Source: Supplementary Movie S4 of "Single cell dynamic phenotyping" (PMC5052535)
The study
The authors develop a workflow for imaging, tracking and filtering single-cell data from live cultured cancer cells, and use it to measure how much cells differ in motility, protein localisation, division and death.

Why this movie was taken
It belongs to the androgen receptor (AR) assay. Human PC3 cells stably expressing GFP-tagged AR (polyclonal, FACS-sorted population) were treated with the AR agonist R1881. Gray is GFP-AR fluorescence only. Pink dots mark nuclear locations determined by the Harmony software from a DRAQ5 nuclear stain, which is not itself displayed. The caption says the first frame carries cell ID numbers. Single field, 20x/0.45 objective, widefield-type high-content imager (Operetta). The assay was imaged every 1 min for 30 min (T0 to T30), matching the 31 frames. Ligand was added by hand just before T0 according to the Methods, although a figure description calls T0 pre-treatment. No clock is visible in the two frames checked; scale not stated.

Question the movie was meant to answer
Where in the cells is GFP-AR over the 30 min, does its distribution change, and do individual cells differ?

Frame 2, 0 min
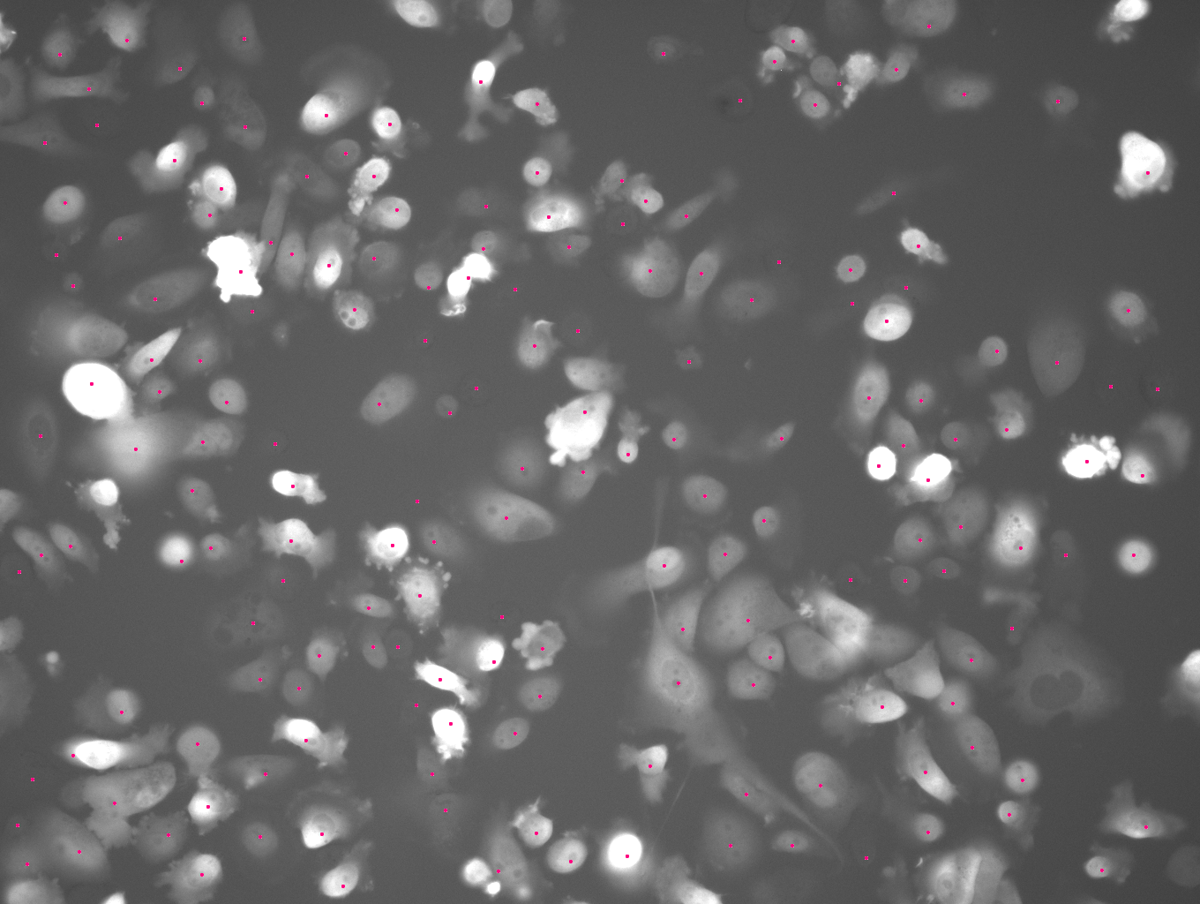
These PC3 prostate cancer cells, which make little or no androgen receptor (AR) of their own, carry GFP-AR, a ligand-controlled transcription factor. In other work, unliganded AR is held largely in the cytoplasm by Hsp90-containing chaperone complexes; an agonist such as R1881 changes its shape, exposes its nuclear localisation signal and drives importin-mediated entry into the nucleus, where it binds DNA. The experiment asks how quickly, and how uniformly, individual cells make that shift.

At the start, the cells differ greatly in how much receptor they hold: some saturate the detector, many are dim, and several marked nuclei have almost no detectable GFP-AR around them, as a polyclonal population would predict. Location varies too. A large spread cell at lower right keeps receptor in its cytoplasm around a dark, bilobed nucleus, whereas many spread cells show it across cytoplasm and nucleus with little contrast. Others already have a brighter oval at the nuclear marker, with fainter cytoplasm around it. That could be receptor already in the nucleus, through basal import or very early ligand response, but in widefield the thick cell centre also looks brighter. Many cells are rounded or blebbed, possibly stressed or poorly attached, making their compartments hardest to separate.

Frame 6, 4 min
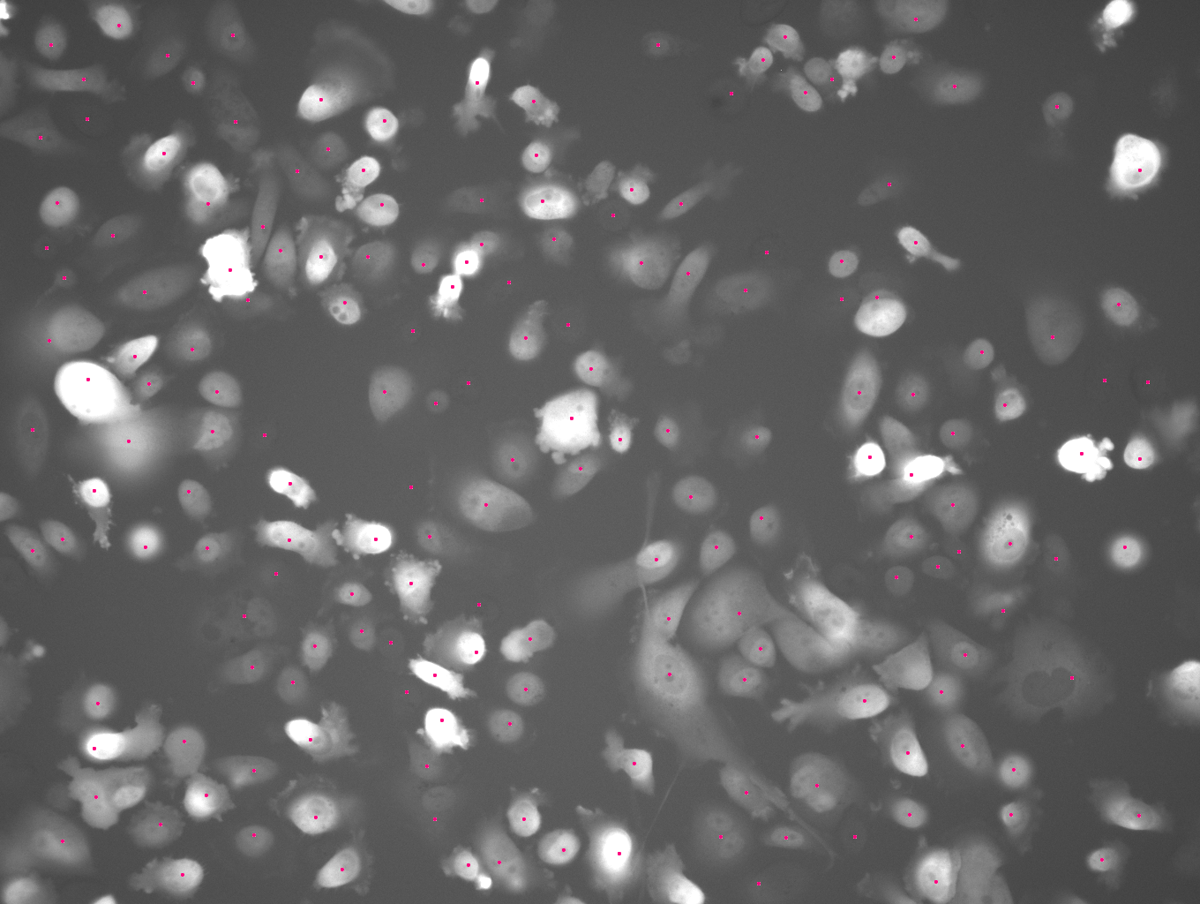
The receptor has not moved into nuclei in a synchronous wave over these four minutes. The most informative cell, the large flat one at lower right, still excludes GFP-AR from its bilobed nucleus, and many dim spread cells keep nearly equal signal in both compartments. A few others, including one near the lower left edge and one just above the large blebbing cell at centre, now show a clearer bright oval within fainter cytoplasm. That fits early agonist-driven import, but rounding or a focus change could sharpen the same pattern.

The clearest activity is at the cell surface. The very bright cell at upper left pushes out a lobe and draws it back within about a minute, and a neighbour's bleb also comes and goes. Such quick cycling suggests active, actomyosin-driven blebbing. It does not settle the cells' fate, because in other work apoptotic cells also bleb through ROCK-driven contraction (PMC8087448). The bright two-lobed object gains a second nuclear marker as its lobes become more distinct, probably two touching cells being resolved; division is not shown.

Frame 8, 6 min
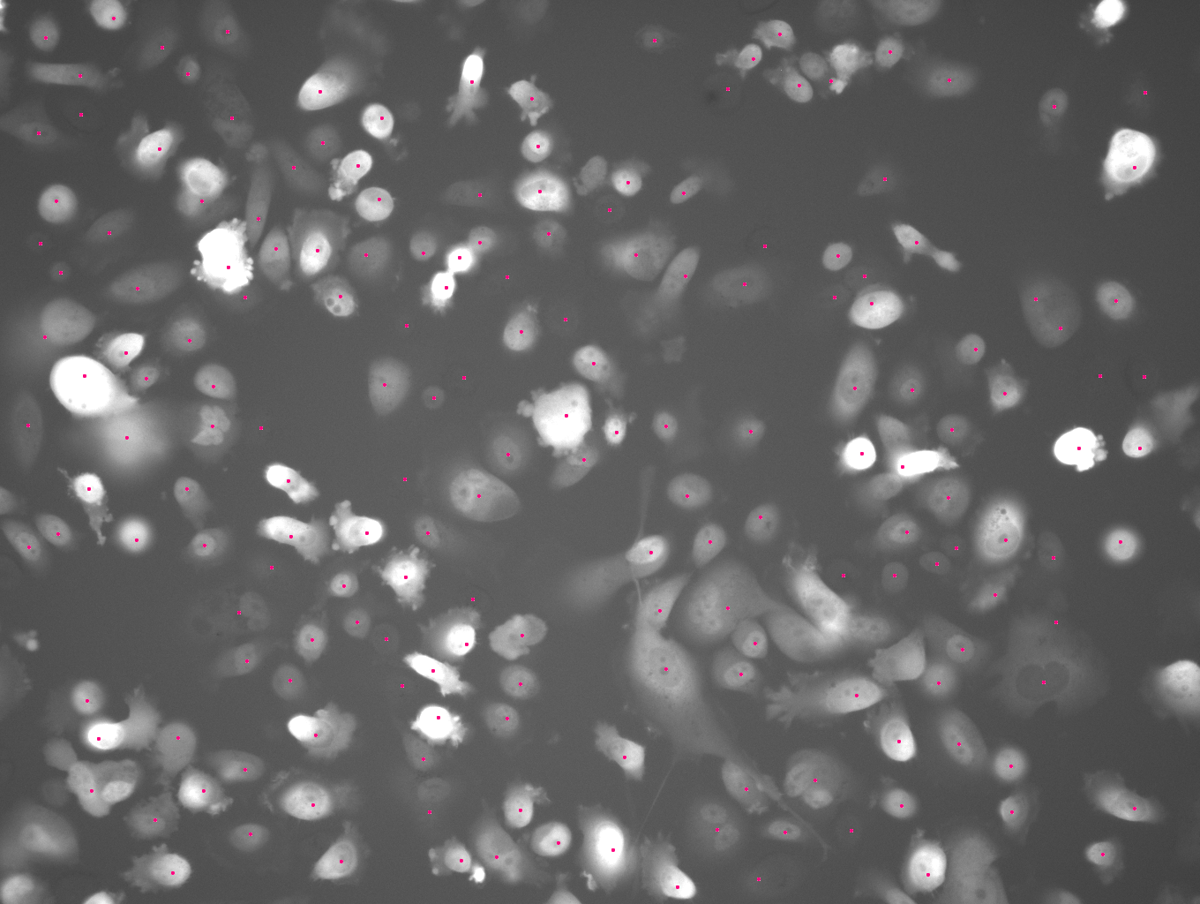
Receptor import is now visible in several cells, though still not as one population-wide step. In the large spread cell of the lower-centre cluster, where cytoplasm and nucleus looked alike at 4 min, a mottled, lobed nucleus now stands out with small dark spots, probably nucleoli. Two small cells just below it show nuclear ovals inside fainter cytoplasm, and the teardrop-shaped cell below the central blebbing cell has a mottled nucleus. These changes fit early agonist-driven import. The long spindle cell beside them stays nearly uniform and the large flat cell at lower right still holds GFP-AR around its bilobed nucleus, so a general focus change is an unlikely sole cause. A dim left-hand cell's lobed nucleus sharpens too, probably because receptor now fills a nucleus that was lobed already.

Cortical activity continues. The saturated cell near the right edge throws a large lobe toward its neighbour and retracts it by 6 min, while the brightest upper-left cell replaces broad lobes with many small blebs. In other blebbing cells, pressure pushes out weakly anchored membrane, then a rebuilt actomyosin cortex pulls it back; GFP-AR here probably just fills the blebs with the cytoplasm. The touching bright pair stays joined, its lower cell now rounder.

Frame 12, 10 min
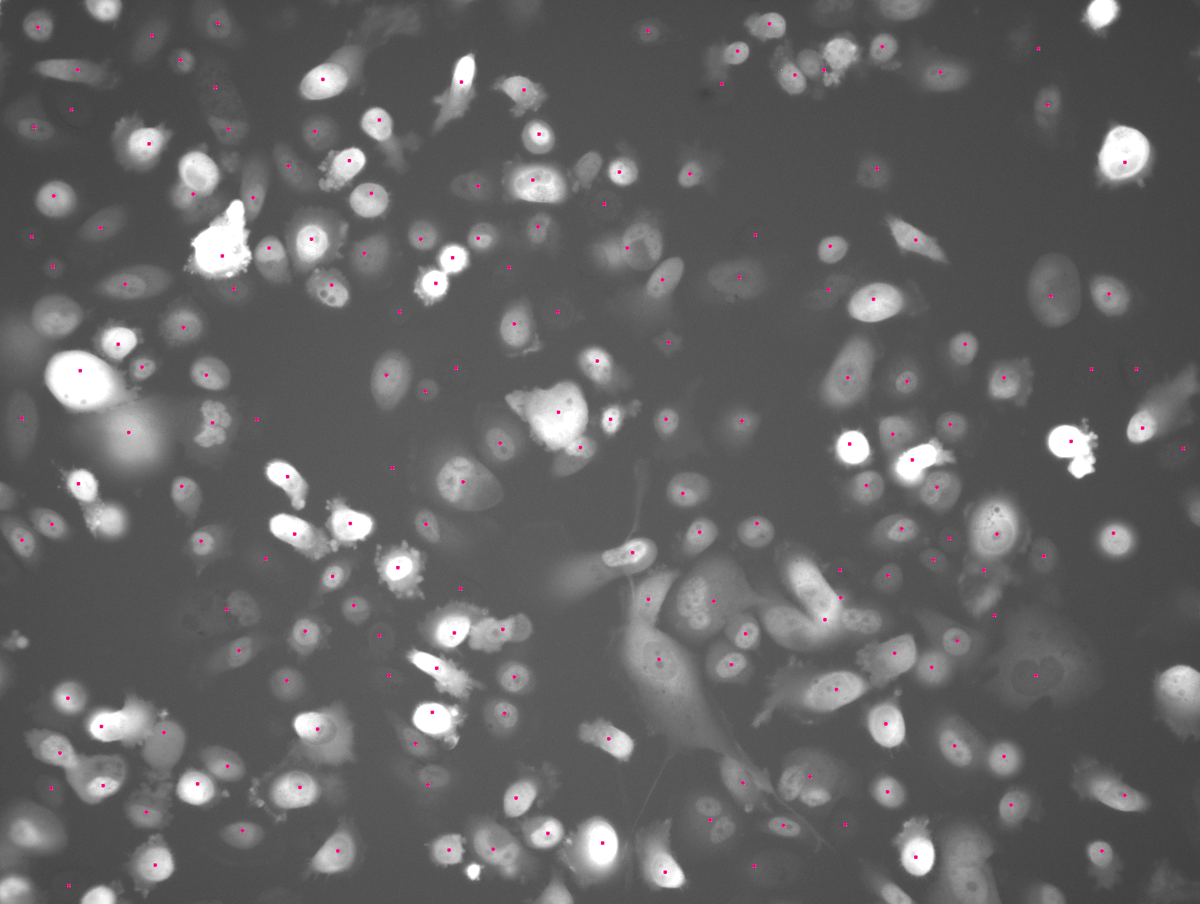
The agonist response is now spreading at its fastest: across measurable cells, nuclear GFP-AR rises by about 14% in these four minutes, more than in any other interval so far, and about three quarters of them gain. In the teardrop-shaped cell below the central blebbing cell, the nucleus brightens stepwise while its cytoplasm fades, leaving dark spots that are probably nucleoli excluding receptor. The large spread cell in the lower-centre cluster does the same, its nucleus now holding about 2.2 times the cytoplasmic signal, up from 1.7. Loss from the cytoplasm with gain in the nucleus, in a flat cell that keeps its shape, favours importin-driven entry over rounding. Timing differs between cells: the long spindle cell stays nearly uniform, and the large flat cell at lower right still lacks a nucleus brighter than its cytoplasm, although the contrast is weakening.

The elongated cell above the cluster begins to slide its already bright nucleus out of its rounded end, and the nucleus stretches as it enters the narrower part of the cell.

Blebbing continues independently, with the brightest upper-left cell extending one broad, growing protrusion.

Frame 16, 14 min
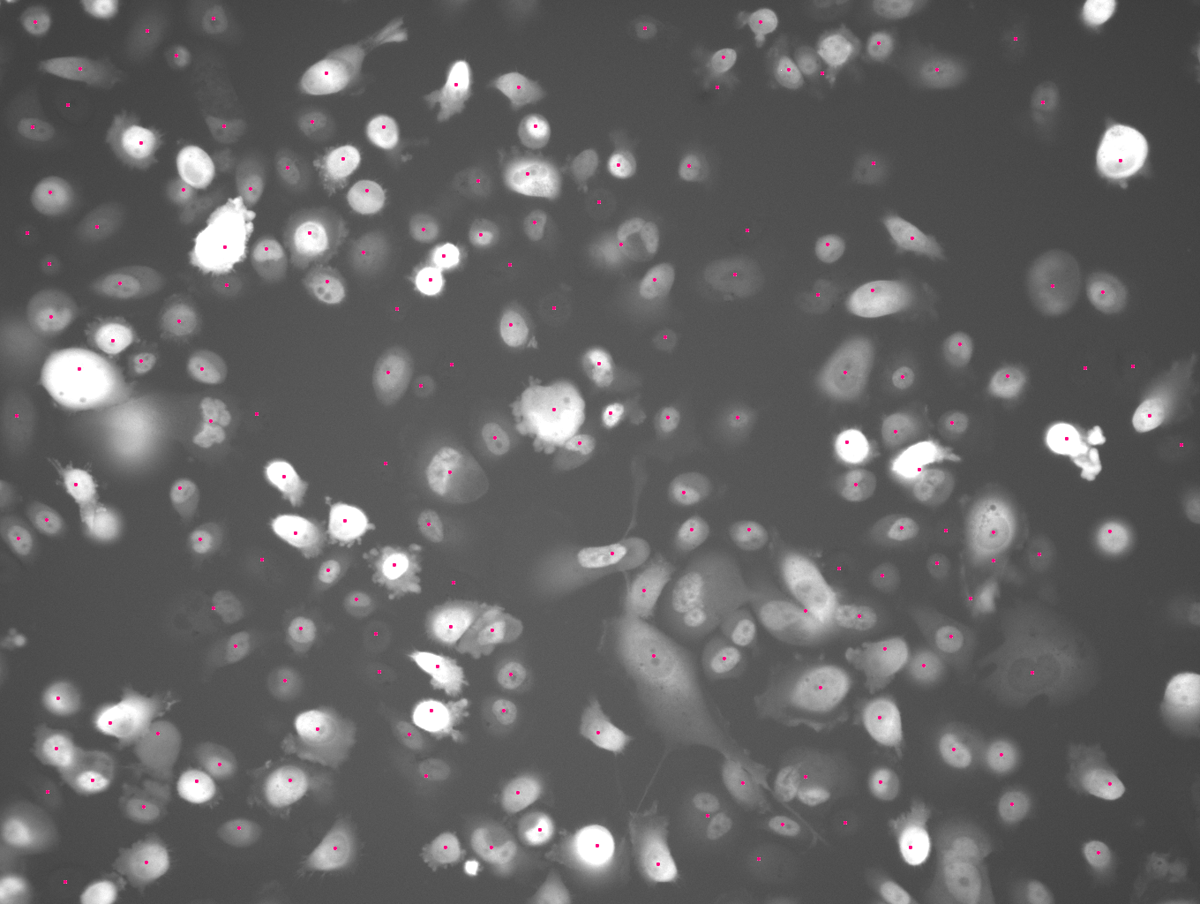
Agonist-driven import is continuing, and most measurable nuclei gain again. The teardrop-shaped cell below the central blebbing cell has a nucleus that stands out more strongly as its cytoplasm fades, and the large spread cell in the lower-centre cluster now holds nearly three times as much signal in its lobed nucleus as in its cytoplasm. Receptor entry is probably outpacing export, with chromatin binding helping to retain it, although focus may sharpen some edges. The large flat cell at lower right lags: its bilobed nucleus is still slightly darker than its cytoplasm, but less so than before.

The elongated cell just above that cluster had a bright nucleus from the start; what changes is its position. The nucleus slides out of the rounded end into the cell's narrower middle, stretched into a rod, leaving dim cytoplasm behind it. This is probably cytoskeletal force pulling or pushing the nucleus through a tight space.

Membrane activity varies by cell. The brightest upper-left cell withdraws its broad protrusion and returns to many small blebs, while the saturated right-hand cell reshapes its lobes every minute. A spread cell right of the lower-centre cluster instead develops a ruffled margin that persists from 12 min, probably an actin-driven lamella.

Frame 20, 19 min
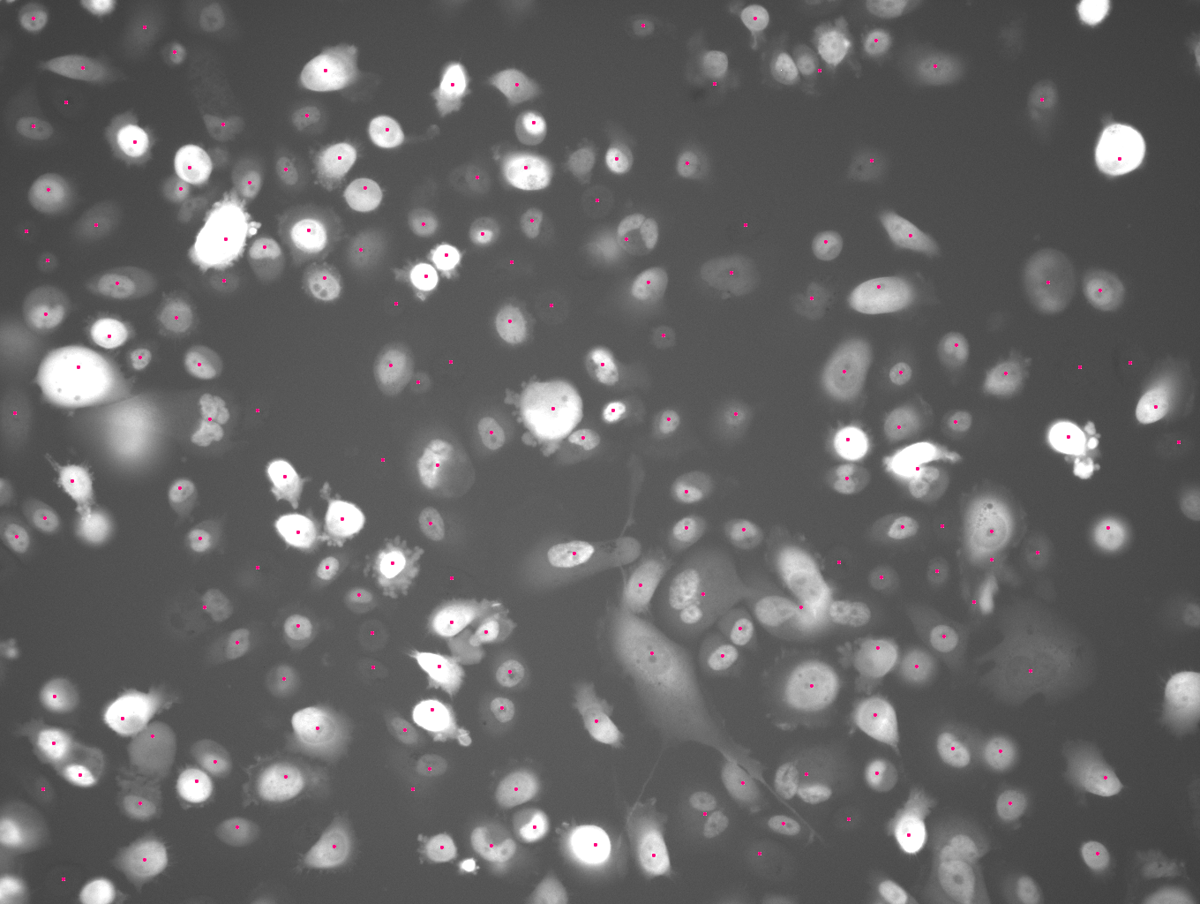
Nuclear import is still reshaping the receptor distribution, and a slow, informative cell now reaches a turning point. In the large flat cell at lower right, the nucleus that excluded GFP-AR is now hard to distinguish from the cytoplasm. Its nuclear signal has climbed gradually since the first minutes while the cytoplasm just above the nucleus stays about level, which fits slow entry toward equal concentrations, though a small focus change could also blur the nuclear edge. The teardrop-shaped cell keeps its bright nucleus with dark, probably nucleolar, gaps while its visible cytoplasm shrinks and fades. Import would deplete that cytoplasmic pool, but the cell is also drawing in, so retraction contributes to the contrast.

Cell mechanics now vary strongly. A bright cell near the top left pulls in its long tail mostly between 14 and 17 min and becomes compact, probably as adhesions release and actomyosin contracts. The elongated cell above the lower-centre cluster steadily carries its nucleus away from its rounded end. The ruffled cell beside that cluster loses much of its visible margin, so its lamella was short-lived. Blebbing continues elsewhere.

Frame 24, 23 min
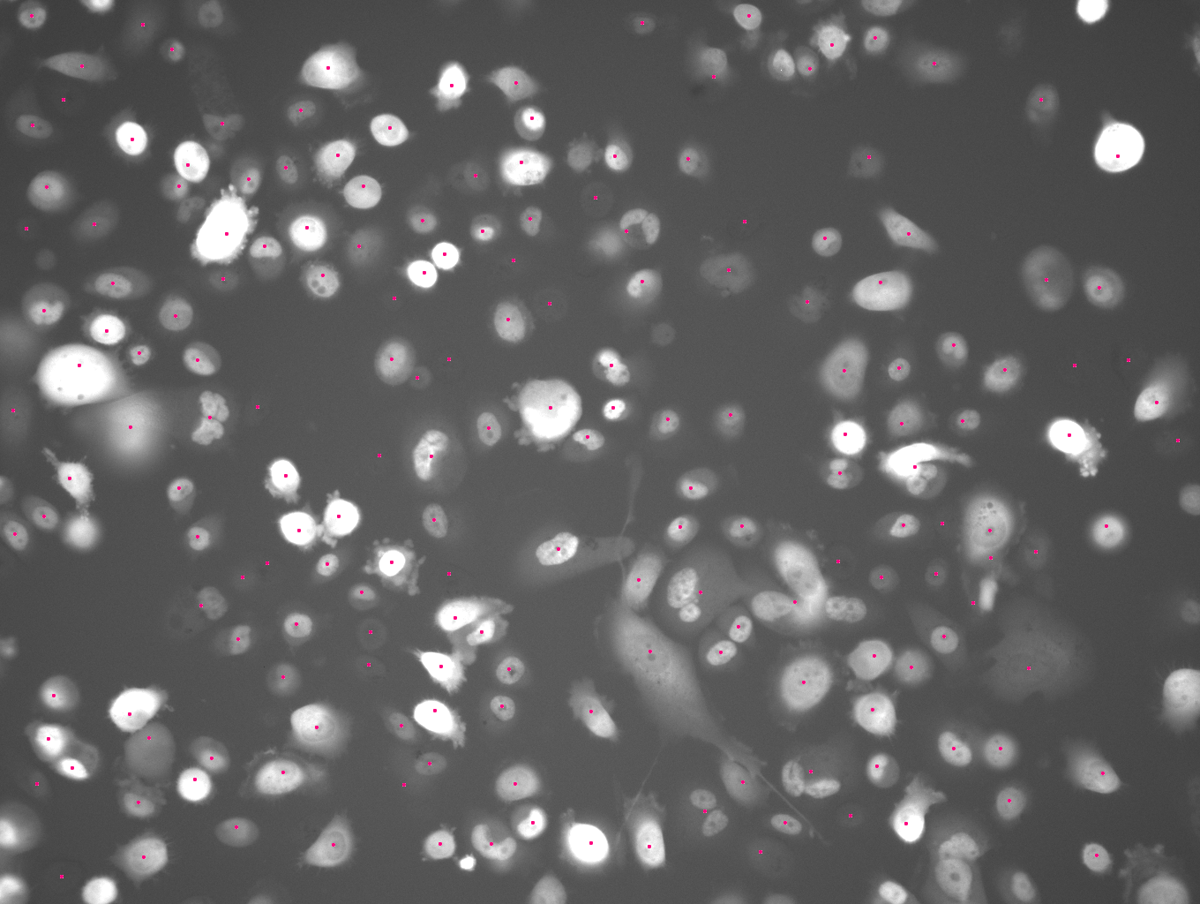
The receptor's fast redistribution seems to be slowing, with cells settling at different nuclear-to-cytoplasmic ratios. The teardrop-shaped cell and the large spread cell in the lower-centre cluster keep bright, mottled nuclei within fainter cytoplasm, with only small further gains. In contrast, the long spindle cell below that cluster still has nearly equal GFP-AR in both compartments, apart from a dark, probably nucleolar, spot. The large flat cell at lower right stays near equality, with no nuclear excess yet. Import may nearly balance export in these cells, or thick overlying cytoplasm may hide a modest nuclear gain.

The elongated cell above the cluster continues moving its nucleus away from its rounded end, which narrows, consistent with a trailing rear being left behind. Blebbing is reversible: a cell near the top left and another right of centre become smooth, while the saturated right-hand cell replaces large lobes with a cluster of smaller blebs. A bright cell near the bottom right instead spreads a ruffled protrusion.

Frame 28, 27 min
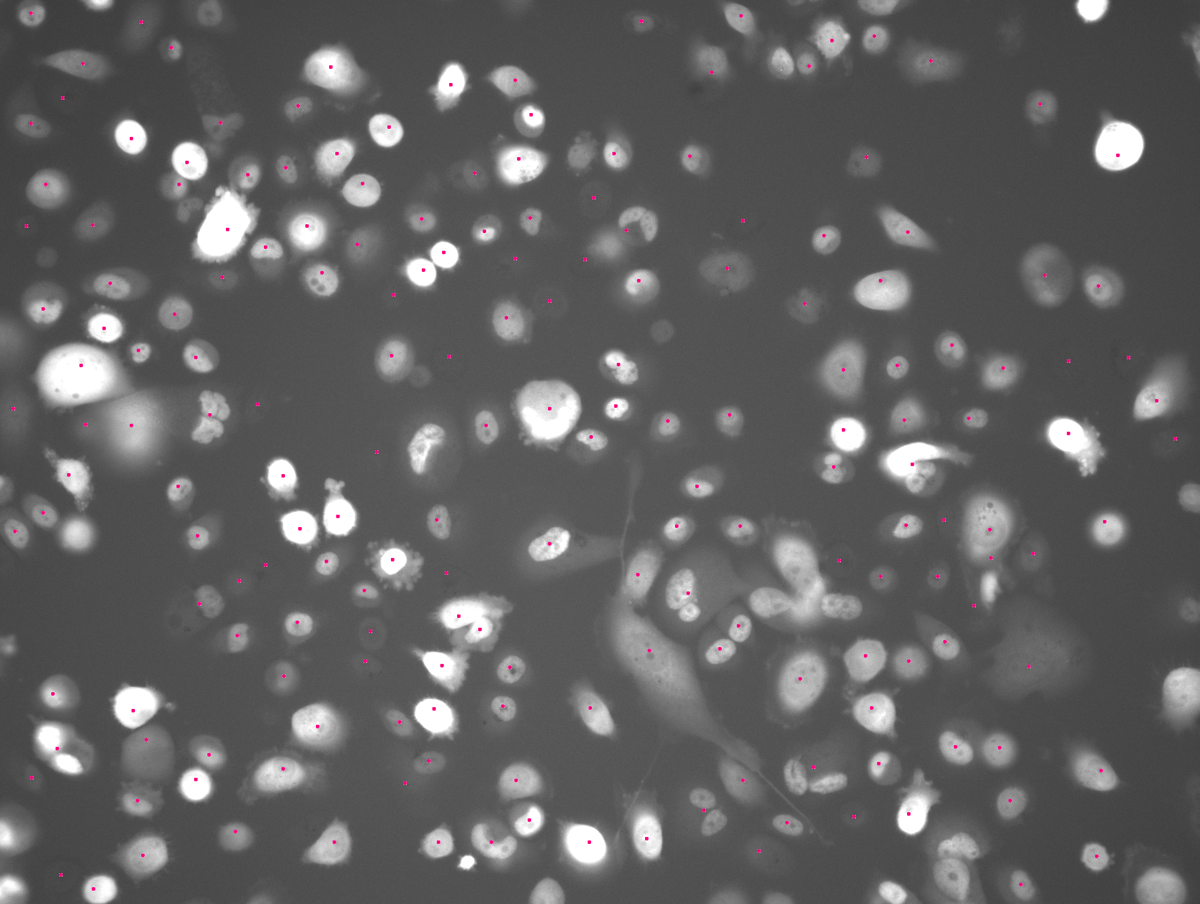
Most cells' nuclear receptor now looks close to a plateau, but a few are still concentrating it. Across measurable nuclei the signal rises only about 2% in these four minutes. The large spread cell in the lower-centre cluster is an exception: its lobed nucleus goes from about four to nearly five times its cytoplasmic signal, brightening slightly as the cytoplasm keeps fading. The long spindle cell below stays nearly uniform apart from small dark, probably nucleolar, spots, and the large flat cell at lower right still shows no visible nuclear excess. In cells that have levelled off, import probably balances export plus nuclear retention; cells may differ in transport, chaperone release or receptor dose, which this movie cannot separate.

In the elongated cell above the cluster, the nucleus is advancing more slowly than before as the rear narrows and retracts. Protrusions remain transient. The bright cell near the bottom right draws its ruffle into a narrow stalk, and its corner neighbour loses its fringe. Meanwhile, a cell at the cluster's right side regains a faint ruffled margin from about 24 min, and a bright left-of-centre cell keeps a bleb cluster that appeared by about 24 min and enlarges it by 27 min.

